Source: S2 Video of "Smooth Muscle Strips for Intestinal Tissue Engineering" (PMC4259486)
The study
The authors strip the smooth muscle layers (circular and longitudinal together) from the intestine of 3-5-day-old Lewis rat pups, mince them into pieces under 500 µm (muscle strips, MS), and compare them in culture with enzymatically dissociated smooth muscle cells.

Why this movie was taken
To assess the activity of an MS culture after 14 days on collagen-coated plastic, with no stimulating drug mentioned. The culture was loaded with Fluo-4 Direct, an intracellular calcium indicator. The movie is processed, not raw fluorescence: only every 4th frame was kept and the initial image was subtracted. Grey means no change from that image, black an increase in calcium signal, white a decrease; tissue movement can also produce white areas. Single panel, 100x magnification; the related figure has a 200-µm scale bar. MS are about 200 µm across, with cells growing outward from them; the paper calls some surrounding cell groups "ganglia". Nothing is named in the frames; the large oval body is presumably the MS. Frame interval is not stated.

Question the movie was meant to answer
Does intracellular calcium change over time in the cultured strip and the cells around it, and if so where and with what timing?

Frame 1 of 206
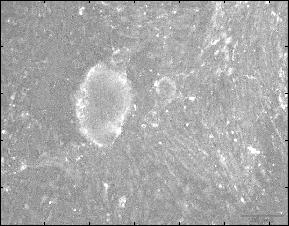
The large oval body, presumably the muscle strip, is a piece of neonatal gut muscle wall that has kept some of its native mix of cells through 14 days of culture. Cells that have grown out of it surround it, many of them elongated and lying in parallel, and two or three small rounded clusters beside it may be the cell groups the authors call "ganglia".

In intact gut, interstitial cells of Cajal generate slow waves that pass through gap junctions into smooth muscle. Depolarisation opens L-type calcium channels, and calcium–calmodulin activates myosin light chain kinase, so the muscle contracts; enteric neurons and glia adjust this rhythm. Fluo-4 reports the calcium step. With no drug mentioned, the experiment asks whether the culture produces calcium activity by itself, and whether strip and surrounding cells share its timing.

This opening frame shows anatomy in such full detail that it is almost certainly the starting Fluo-4 image before subtraction. It therefore shows where dye sits, not a fall in calcium. The strip's rim, the small clusters and many outgrowth cells are brightest, through thicker tissue, better loading or higher resting calcium, while the strip's core is dimmer, perhaps because dye penetrates it poorly. One frame cannot separate these, or show any rhythm.

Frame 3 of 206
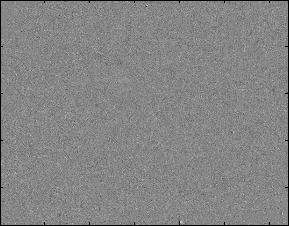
The culture has not yet departed from its starting state: the strip, the small clusters beside it and the outgrowth cells all match the reference image, with only pixel noise between them. No cell group has raised or lowered its calcium detectably, and the tissue has not shifted, since even slight shortening of the strip would leave a paired outline along its rim.

Matching the reference is not the same as resting. Subtraction shows only change since the movie began, so any group that was already raised when the reference was taken would look just as flat. Such a group should betray itself by sinking below the reference as its calcium recovers. If the culture has a rhythm, each population may have been caught at a different point in its cycle, and a quiet moment this short cannot show that a rhythm exists.

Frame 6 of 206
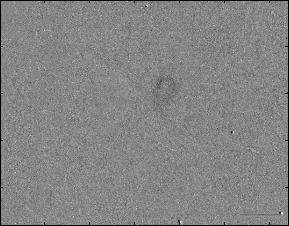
A small rounded group of cells has begun to raise its calcium, the first local departure from the reference level. The group, one of the clusters lying just beside the strip, was silent until the preceding frame. Fluo-4 now reports a faint ring of higher calcium with a weaker extension on one side. The signal lacks the matching pale edge that movement would produce, so a calcium rise is more likely than contraction.

Cells around the whole ring rise within one displayed interval, suggesting they are coupled or share an input. The source could be voltage-gated entry or release from internal stores, and the cells could be neurons, glia, interstitial cells of Cajal or muscle; the dye cannot tell. The weaker centre may reflect less active cells, or simply less dye, since the cluster's middle was also dimmer in the opening image.

The outgrowth elsewhere shows no clear rise yet, so this activity is local so far. One onset does not establish a rhythm.

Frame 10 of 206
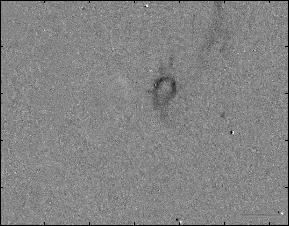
The cell group has gone into a full calcium transient, and a second cell population has joined it. Fluo-4 in the ring climbs steeply for about two displayed frames and then holds near its peak, while short processes or adjoining cells at both ends of the group also rise. A fast rise with a plateau suggests calcium entry or store release that is now balanced by pumping.

Within about one frame of the ring, a separate elongated band of outgrowth cells rises along most of its length almost together, most strongly at its far end. Cells between the band and the ring also rise, though only faintly. No wavefront can be followed at this frame rate. Fast spread through this faint bridge, or a shared input reaching both groups, would fit equally well. A lone cell on the side away from the strip begins later and climbs more slowly.

Small paired bright and dark spots now appear on the ring's rim, so slight contraction may be following the calcium rise, though most of the ring shows no displacement.

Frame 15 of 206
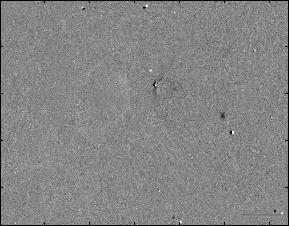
The ring of cells and the outgrowth band are both ending their calcium transients. Fluo-4 falls in both within the first two displayed frames. The band is almost at baseline three or four frames later, while the ring dims more gradually and still keeps about a quarter of its peak. The ring's decay is slower than its rise, as expected when influx or release stops and pumps (SERCA and plasma-membrane ATPases) and Na⁺/Ca²⁺ exchange clear the calcium. Near-parallel recovery fits a shared event, but does not prove coupling.

The lone cell behaves differently: its calcium keeps climbing as the others fall, then stays high. It is probably outside the group's synchrony, with its own slower release or clearance.

The paired spot on the ring's rim grows while the ring's calcium falls, as a small contraction lagging its calcium signal would do. A pair on an isolated speck elsewhere does not grow this way, so that one is probably displaced debris. The large oval, presumably the strip, shows no calcium rise. It has sunk slightly below the reference, so its calcium may have been raised when the reference was taken; bleaching is the alternative.

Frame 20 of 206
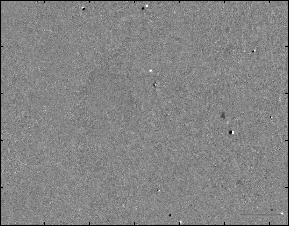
The strip itself has now fired a calcium transient. Fluo-4 rises around most of its rim within one displayed interval, holds for about two more frames, then falls to roughly half of its rise. So rapid a rise across so many cells suggests electrical coupling, perhaps muscle driven by interstitial cells of Cajal, though the dye identifies neither. The flank facing the ring and the opposite end respond most; the weaker core may hold less active cells or less dye. No paired edge outlines the strip, so contraction is not evident.

Faint strands of outgrowth on the strip's side away from the ring begin a slower, much weaker rise at about the same time, so the strip may have followers of its own, as the ring has the band.

The strip rises about ten frames after the ring did, when the ring has lost most of its signal, and neither ring nor band fires again with it. Either a delayed link or separate pacemakers could explain this. The lone cell stays raised, dimming slowly. Because the strip's earlier lowering reversed so completely, it was probably a low-calcium phase and not bleaching.

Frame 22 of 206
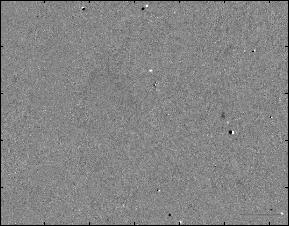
The strip is still in the later part of its calcium event while the ring and outgrowth band rest at baseline. After its first fast fall the strip's signal holds level at about half of the earlier rise, clearest in the flank facing the ring. Such a shoulder would fit continued influx or release balanced by clearance, as in the plateau of a slow wave, though voltage is not measured here. The faint strands beyond the strip stay slightly raised with it.

Neither ring nor band begins a new rise, so the strip's firing has not visibly re-excited them. They may be refractory while channels recover and stores refill, or may simply be waiting for the next pacemaker input. One event per group does not establish a rhythm.

The lone cell remains above its reference level, dimming only slightly, and has outlasted the ring's transient, which supports independent control through prolonged release or slow clearance.

The paired spot on the ring's rim is relaxing slowly, while a pair on a separate speck holds unchanged. That difference favours slow relaxation of the ring over fixed debris at this site.

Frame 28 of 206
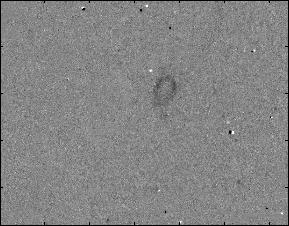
The ring of cells has started a second calcium transient, about 22 displayed frames after its first began, so this group can fire repeatedly with no drug mentioned. It was still near baseline one frame earlier; now Fluo-4 rises around the whole ring at once, with a weak extension at the same end as before. That repeat suggests the same coupled cells are recruited each time, perhaps by a pacemaker, although two events give only one interval and cannot show regularity.

The outgrowth band is already rising faintly, with the ring or less than one frame behind it, so the pairing of ring and band has also repeated. The strip's long shoulder has collapsed over the preceding four frames and its calcium is still falling as the ring fires, about 12 frames after the strip began. The faint strands beyond the strip have passed their peak. The lone cell has sunk to about a fifth of its own peak.

The paired spot on the ring's rim faded away during the rest while others persisted. It grew after the ring's calcium rise and disappeared before the next, as slight contraction followed by slow relaxation would do.

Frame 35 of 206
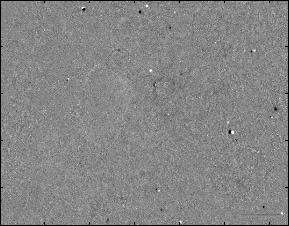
The ring and the outgrowth band have repeated their sequence: the ring's calcium peaks within a frame or two, the band rises with it or less than a frame behind, and both recover over the next few frames. The repeated pairing makes chance overlap less likely and favours a link or shared pacemaker. The ring's transient is about a fifth smaller than the first and shorter, perhaps because stores or channels had not fully recovered.

The first lone cell does not respond this time and has returned to baseline. Instead a different isolated spot, farther from the strip near the edge of the field, darkens slowly as the ring recovers. It is probably another cell with its own slow transient, although a particle settling there could look alike. Two different spots at two different ring events do not show that such cells follow the ring.

The paired spot on the ring's rim reappears as calcium falls, so a small delayed contraction now seems likelier than fixed debris. The strip does not fire but reads slightly lower, as it did before its first transient; this may be a recurring low phase or slight movement.

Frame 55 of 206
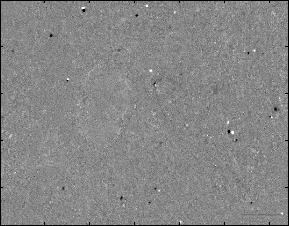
The strip and the ring have each completed another calcium transient, alternating about half a cycle apart. The strip's rim fires first, within three frames of its low phase, and its flank facing the ring fades last. The ring fires about 11 frames later and is back near baseline now. Its three onsets are 20–22 frames apart, and the strip's two are 21 apart, which suggests paced rhythms. Keeping the same order and spacing favours delayed coupling or a common driver, although two pacemakers with similar periods could still look like this over so few cycles.

The outgrowth band again rises with the ring, about a frame behind, and has already recovered. The faint strands on the strip's far side cycle with the strip instead, rising more slowly than it does. The culture therefore behaves as two territories, one timed with the ring and one with the strip.

The strip again reads below reference before its next expected firing. That recurrence supports a real low-calcium phase, with the reference caught at a higher level.

The paired spot on the ring's rim is absent before this transient and returns as it declines, strengthening the case for a small delayed contraction. The isolated spot near the field's edge stays dark long after the ring recovers, out of step with the rhythm.

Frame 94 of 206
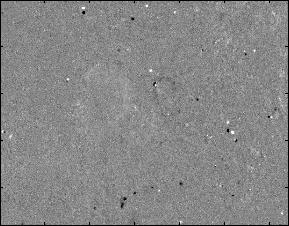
The culture goes through two more alternating cycles, the strip firing at about frames 57 and 77 and the ring at 67 and 86, so the ring follows by about 10 and then 9 frames. The ring's 19-frame spacing is slightly shorter than the strip's 20, so the ring is slowly gaining on the strip. That argues against one rigid delay and favours loosely linked pacemakers of similar period.

The strip's second rise is concentrated in the flank facing the ring and at the opposite end, so its cells are recruited unevenly. The outgrowth band joins the ring both times; before the first, its far end is already faintly raised for several frames, so the band may have some activity of its own.

Something new happens during the ring's transient near frame 87: a patch at the strip's end away from its usual leading flank, with a thin strand extending beyond it, fires with the ring instead of with the strip. Excitation may occasionally cross between the two territories. The strip then returns to its low phase.

The ring's paired spot fades between firings and returns as calcium falls, again suggesting delayed contraction and slow relaxation. The first lone cell stays quiet through both ring events, so it does not follow the ring.

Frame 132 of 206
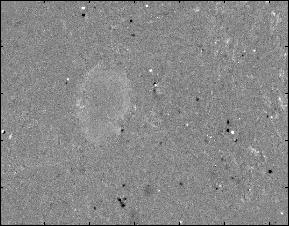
The strip and the ring still alternate with no drug mentioned, so their pacing has outlasted many cycles, but one strip cycle nearly fails. Near frame 98 the strip's rise is only about a third of its usual size; at the next, near 117, it is full again. The weak cycle follows the one in which part of the strip fired out of turn with the ring, so those cells may still have been refractory, though one instance cannot show this.

The ring fires about seven frames after the strip in both cycles, a shorter delay than before, and keeps its 19-frame spacing through the strip's weak cycle. Its pacing therefore does not depend on a full-sized strip event. Its rapid rise, brief plateau and recovery look unchanged, and the outgrowth band accompanies both firings at its usual size.

The strip's range has shifted downward: its peak barely reaches the reference overall, and its trough is lower than at the previous frame. Bright patches of outgrowth beyond the ring also read lower, so gradual dye loss or bleaching is likely.

The paired spot on the ring's rim now never fully disappears, but still grows after each transient and shrinks before the next. A lasting displacement has probably been added to the rhythmic one.

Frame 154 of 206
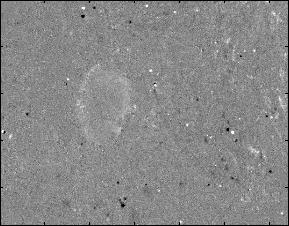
The strip and the ring go through another alternating cycle, so their spontaneous rhythm persists. The strip's calcium climbs out of its low phase within four displayed frames and stays up for about seven more. It drops just as the ring fires, about eight frames after the strip's rise. The delay therefore remains clearly shorter than the 11–12 frames of the early cycles.

The ring's transient is nearly as large as in earlier cycles and clears over about ten frames. The outgrowth band rises within a frame of it and recovers alongside.

The lone cell that was active at the start fires a second time, after well over a hundred quiet frames. It begins with the strip, peaks just before the ring fires, and is still at about half its peak now. As it has ignored many ring and strip events, it probably follows its own much slower calcium cycle.

The strip's average peak no longer reaches its reference level, yet the swing down to the trough is still clear. The slow decline looks more like dye loss or bleaching under a continuing oscillation than cells failing to fire. One side of the rim, away from the ring, stays below reference even at the peak, so some cells there may have lost more dye, or the edge may have shifted slightly.

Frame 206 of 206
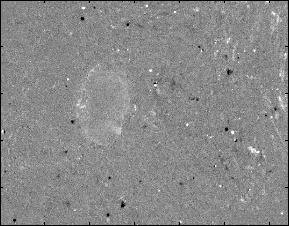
The ring still fires spontaneously at the end of the movie, but its timing against the strip has changed. The ring fires three times in this stretch, near frames 163, 182 and 199, so its last interval is about 17 frames against 19–20 before. The last transient falls almost to baseline, leaving a small raised patch on its far side. It includes a process on the side facing the strip, and the outgrowth band responds weakly but clearly each time.

The strip leads the first two of these ring events by about eight frames and the last by only about five, so its raised phase now overlaps the ring's. Together with the gradual shortening since the start, this fits two weakly coupled or separate pacemakers better than one fixed delay, though a drifting delay remains possible.

The strip's swing is about a third smaller than at the start and stays below reference. Dye loss contributes, but the ring's transients have barely shrunk since its second one, so weaker strip events are also possible.

A branched single cell beyond the ring, near the base of the band, brightens in Fluo-4 steadily and without cycling, so not every cell joins the rhythm. The ring's paired spot persists between firings but still grows after each one, again favouring a small rhythmic contraction on top of a lasting displacement.

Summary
The culture generates its own calcium rhythm, with no drug mentioned, and divides into two territories that keep different phases. The small ring of cells beside the presumed strip fires 11 times, starting near frames 6, 28, 48, 67, 86, 105, 124, 144, 163, 182 and 199. The first interval is about 22 frames, most others 19–20 and the last about 17. Fluo-4 rises around the ring within a frame or two and mostly clears within about ten, as expected if pumps remove calcium after influx or store release. An outgrowth band joins every ring event, together with it or up to a frame later.

The strip fires ten times, near frames 16, 37, 57, 77, 98 (weakly), 117, 136, 155, 174 and 195. Faint outgrowth on its far side rises with it, more slowly. The strip leads the next ring event by about 12 frames at first, 7–8 in mid-movie and 5 at the end. Its signal drifts downward, probably through bleaching or dye loss. Gut pacemaking by interstitial cells of Cajal, driving coupled muscle, could explain this, but no cell type is identified here.

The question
Yes: calcium signal changes repeatedly in the strip and in cells around it. The ring shows this most clearly (frames 6–10 and 28–31), the strip's rim around frames 16–20 and in later cycles, and the outgrowth band with each ring event. Strip and ring have similar periods but are out of phase. The companion movie of dissociated muscle cells shows no comparable rhythm. The movie answers where and in what order clearly, but timing only partly: without a frame interval, frequency cannot be given in seconds, and discarded frames hide fast propagation. Subtraction shows change rather than calcium concentration, and the reference itself seems to have caught the strip partly raised. The strip shows no clear contraction. At the ring, a paired bright and dark spot grows several frames after each calcium rise and shrinks before the next, so a small local contraction is likely, on top of a lasting displacement that builds up later.

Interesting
1. The strip's lead over the ring shortens over the movie, because the ring's mean period (about 19 frames) is slightly shorter than the strip's (about 20). Two weakly coupled pacemakers could do this; so could a drifting conduction delay. Confidence is moderate. In chick gut organoids, separate oscillators synchronised when smooth muscle cells bridged them, and a gap-junction blocker did not abolish this (PMC12373395). Longer full-rate recordings, cutting between the groups, or blocking gap junctions or nerve firing (tetrodotoxin) would test it, with Kit and HuC/D staining afterwards.

2. Near frame 87 one end of the strip fires with the ring, out of turn, and the strip's next event is only about a third of its usual size while the ring keeps time. A stray excitation leaving strip cells refractory could do this. Confidence is low, since it happens once. Pacing the ring or the strip at chosen phases would test whether either resets or weakens the other.

3. Some single cells ignore the rhythm. One lone cell beyond the ring fires only twice, near frames 14 and 142, with a slow rise and slower fall, and a branched cell brightens steadily over the last third. They may be glia, fibroblasts or damaged cells with their own slow store release. Confidence is moderate that they are independent, low for their identity. Cell-type staining after imaging, and purinergic or store-release block, would help.

